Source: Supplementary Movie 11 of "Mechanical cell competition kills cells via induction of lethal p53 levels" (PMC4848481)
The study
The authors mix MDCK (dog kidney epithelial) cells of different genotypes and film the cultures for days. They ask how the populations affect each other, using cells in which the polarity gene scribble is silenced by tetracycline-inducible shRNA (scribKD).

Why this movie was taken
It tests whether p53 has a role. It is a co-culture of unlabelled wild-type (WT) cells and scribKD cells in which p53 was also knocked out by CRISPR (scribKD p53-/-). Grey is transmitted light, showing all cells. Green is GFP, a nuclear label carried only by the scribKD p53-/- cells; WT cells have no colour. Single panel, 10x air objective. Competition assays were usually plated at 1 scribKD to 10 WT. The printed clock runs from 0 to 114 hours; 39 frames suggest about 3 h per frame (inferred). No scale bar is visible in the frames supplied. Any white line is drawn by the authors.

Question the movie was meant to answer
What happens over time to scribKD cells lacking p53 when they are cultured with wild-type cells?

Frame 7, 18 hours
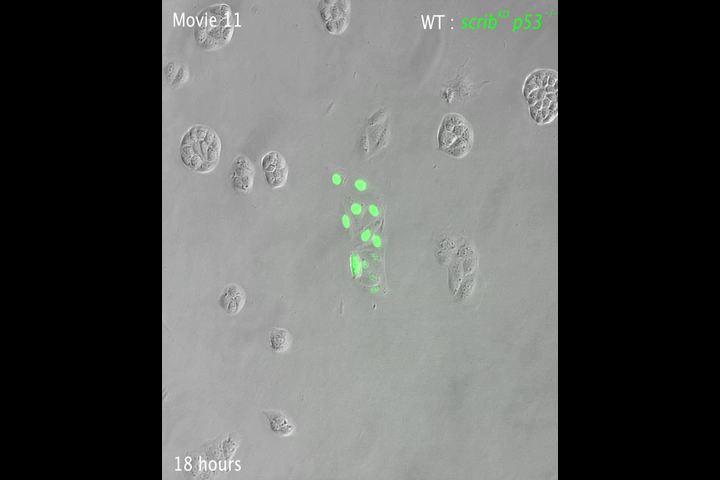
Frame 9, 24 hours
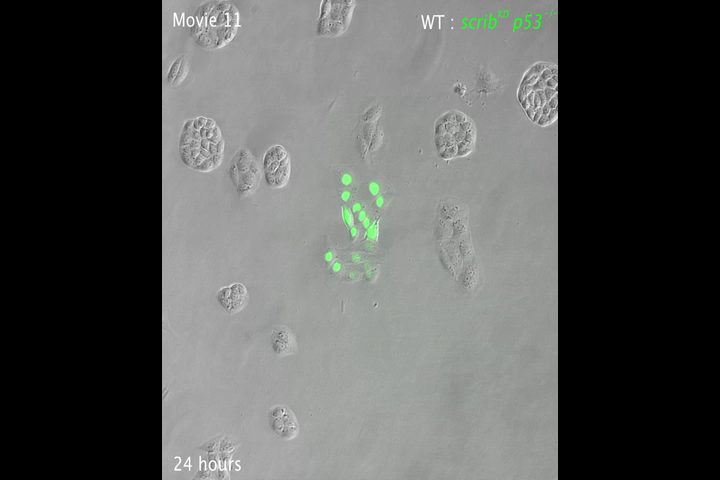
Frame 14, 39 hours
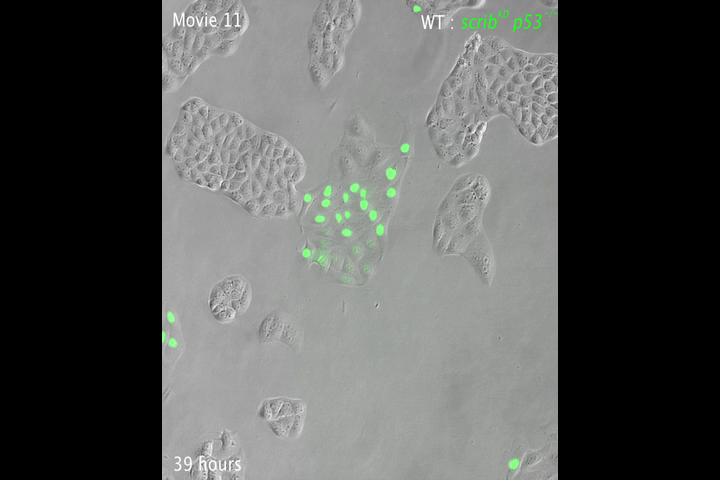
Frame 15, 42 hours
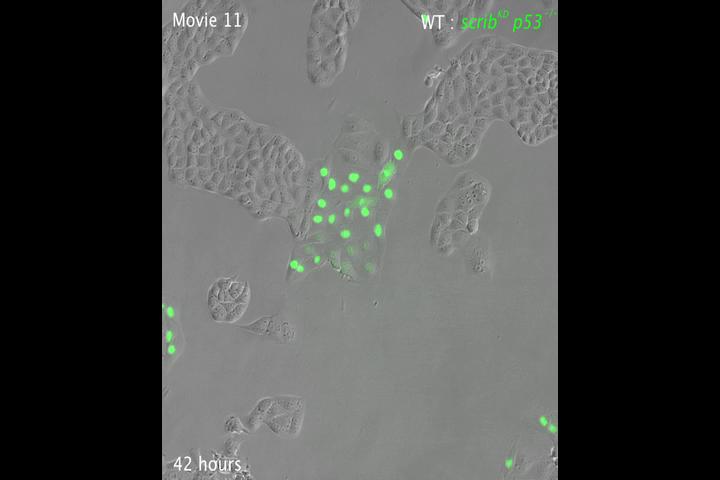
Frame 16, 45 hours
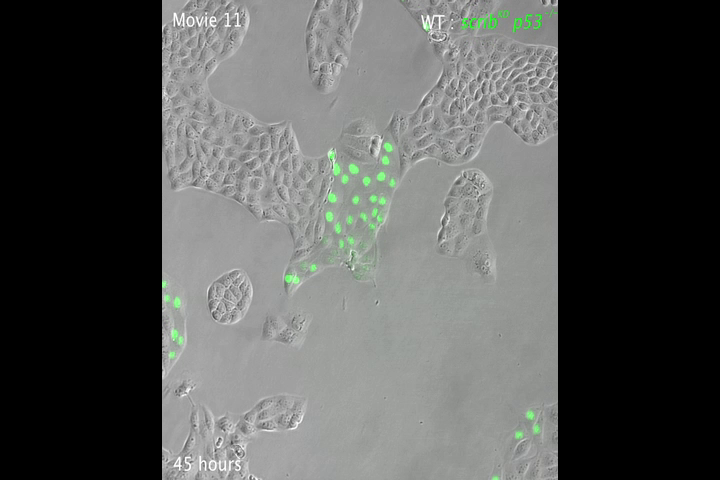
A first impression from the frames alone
Two behaviours inside one mutant patch: the weak-GFP zone spreads and bulges while the bright-GFP zone is squeezed. The frames show a coherent group of weakly labelled cells from about 18 h. It forms the smooth free edge, advances rapidly at 66-69 h, then becomes the small-celled core of the rounded bulge. The column squeezed to two or three cells wide is made almost entirely of bright-GFP cells. The patch therefore may not respond uniformly, and its successful persistence may come largely from one subclone. Inference: the weak cells could carry weaker scribble silencing, be partly non-mutant, or simply have silenced GFP. Position is an alternative, since they were on the open side and escaped early squeezing. If GFP level tracks shRNA level, the movie would partly test knockdown strength as well as p53.

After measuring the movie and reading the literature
Dim cells probably just lost their green label
In the one patch filmed, a dim group of mutant cells is real, but it appears to have stopped making the green marker and to be sharing out what is left at each division; it grew at about the same rate as its bright neighbours while both could be counted, and its position at the open edge is enough to explain why it was squeezed less.

What cannot be tested here comes first: whether Scribble or p53 differs between the dim and bright cells. That needs staining, and there is one patch of this genotype.

A patch of scribble-silenced, p53-null cells survives between wild-type sheets. The first reader saw a dim lower zone that spreads and a bright column that is squeezed, and asked whether two kinds of mutant cell were present.

The dim zone is real and starts earlier than claimed, with three dim and six bright nuclei at 3 h. Between 3 and 39 h the dim group goes from three to eight nuclei while its summed green signal stays flat within 4% in 12 of 13 frames. One undivided dim nucleus held its brightness for 15 h. The bright group's total more than doubled over the same frames, despite clipping. Bleaching or display drift would not do this. The inference is that the dim cells had stopped making GFP and were sharing out the remainder. After 39 h the dim total drifts and the measurement is no longer reliable, and some green remains at 114 h, so a little residual synthesis is possible.

That weakens the worry that dimness reports weaker scribble silencing, because GFP and shRNA are on separate constructs. Dim nuclei also lie inside outlined mutant areas in Supplementary Fig. 4a, in a p53-raised region of the scribKD panel (by eye).

Do the classes behave differently? Not while both could be counted: 1.4 against 1.3 doublings over 27 h, and similar spacing before encirclement. Later the column is indeed all bright, narrowing from about 100 to 12-20 pixels, and its nuclei are tightly packed; dim nuclei look wider spaced, but they are undercounted. Yet 59 of 74 bright nuclei at 84 h lie in the bulge and tail, not in the column, and a few dim cells in the lower-left strand were squeezed as well. The dim core's late area share, at most 40-45%, is not far above its starting third and is biased upward. Position is a sufficient explanation: the dim lineage began at the bottom, facing open ground, while the column lay between closing sheets. Position and lineage are confounded in this single patch, so a lineage effect is not excluded.

Dim nuclei also occur in Movies 1 (right), 2 and 10, without the split in behaviour. The paper prints this patch with the dim core visible but, in the passages read, does not comment. Reporter silencing and dilution are known (abstracts only). The practical residue is modest: counts based on GFP may miss mutant cells that lost the label.

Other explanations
(1) Weak cells make a steady low level of GFP. For: residual green at 114 h. Against: flat total and falling signal per nucleus over 36 h. 0.1.
(2) Weak cells have weaker scribble silencing. For: they spread at the open edge and the column does not. Against: separate vectors, no growth difference, some weak cells also squeezed. Not excluded without staining. 0.1. Compatible with GFP silencing.
(3) Weak cells are partly wild type. Against: inherited nuclear GFP from the start; texture like the bright mutants. Some unlabelled colonies in the field are also flat, so texture is a weak test. 0.05.
(4) Bleaching, focus or display change. Against: one undivided nucleus steady for 15 h and bright total rising over the same frames. 0.03 for frames 2-14; display changes do affect later frames.
(5) Leftover transient GFP from the CRISPR plasmid PX461 (that it carries a GFP marker is established knowledge). Made less likely by 5-7 days of Nutlin-3 selection. 0.05; a variant of the best explanation.

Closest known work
PMC4848481 (opened, passages; the only paper opened): same patch and the same squeezing without elimination; the passages read do not discuss label loss.
Not opened, abstracts from search only: PMC4417590, CMV-GFP lentiviral reporter silenced in blood progenitors without loss of copies (same kind of event, other cells); PMC2377270, E. coli divisions read from GFP dilution (same principle); PMC4511643, spontaneous competing sub-clones in MDCK and other lines (closest to the subclone idea; no growth difference was found here); PMC8137148, biophysical model of epithelial competition.
Left as new: only that this filmed patch contains a label-losing lineage and that the dim core of Fig. 3j is probably that lineage. Six searches returned no report of it.

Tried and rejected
Weak counts, totals and spacings after about frame 18: nuclei near background, display scaling changes; not used as evidence. Frame 4 excluded from the fit; frame 1 unused because one of the two low cells falls in the bright class. First density script failed, rerun as a check. Bright-cell GFP per nucleus not used because of clipping, so there is no bright-cell halving control. Texture at frame 24 set aside (weak area only 606 px). Reader's idea that the weak lineage takes over the patch: not supported by counts to frame 14.

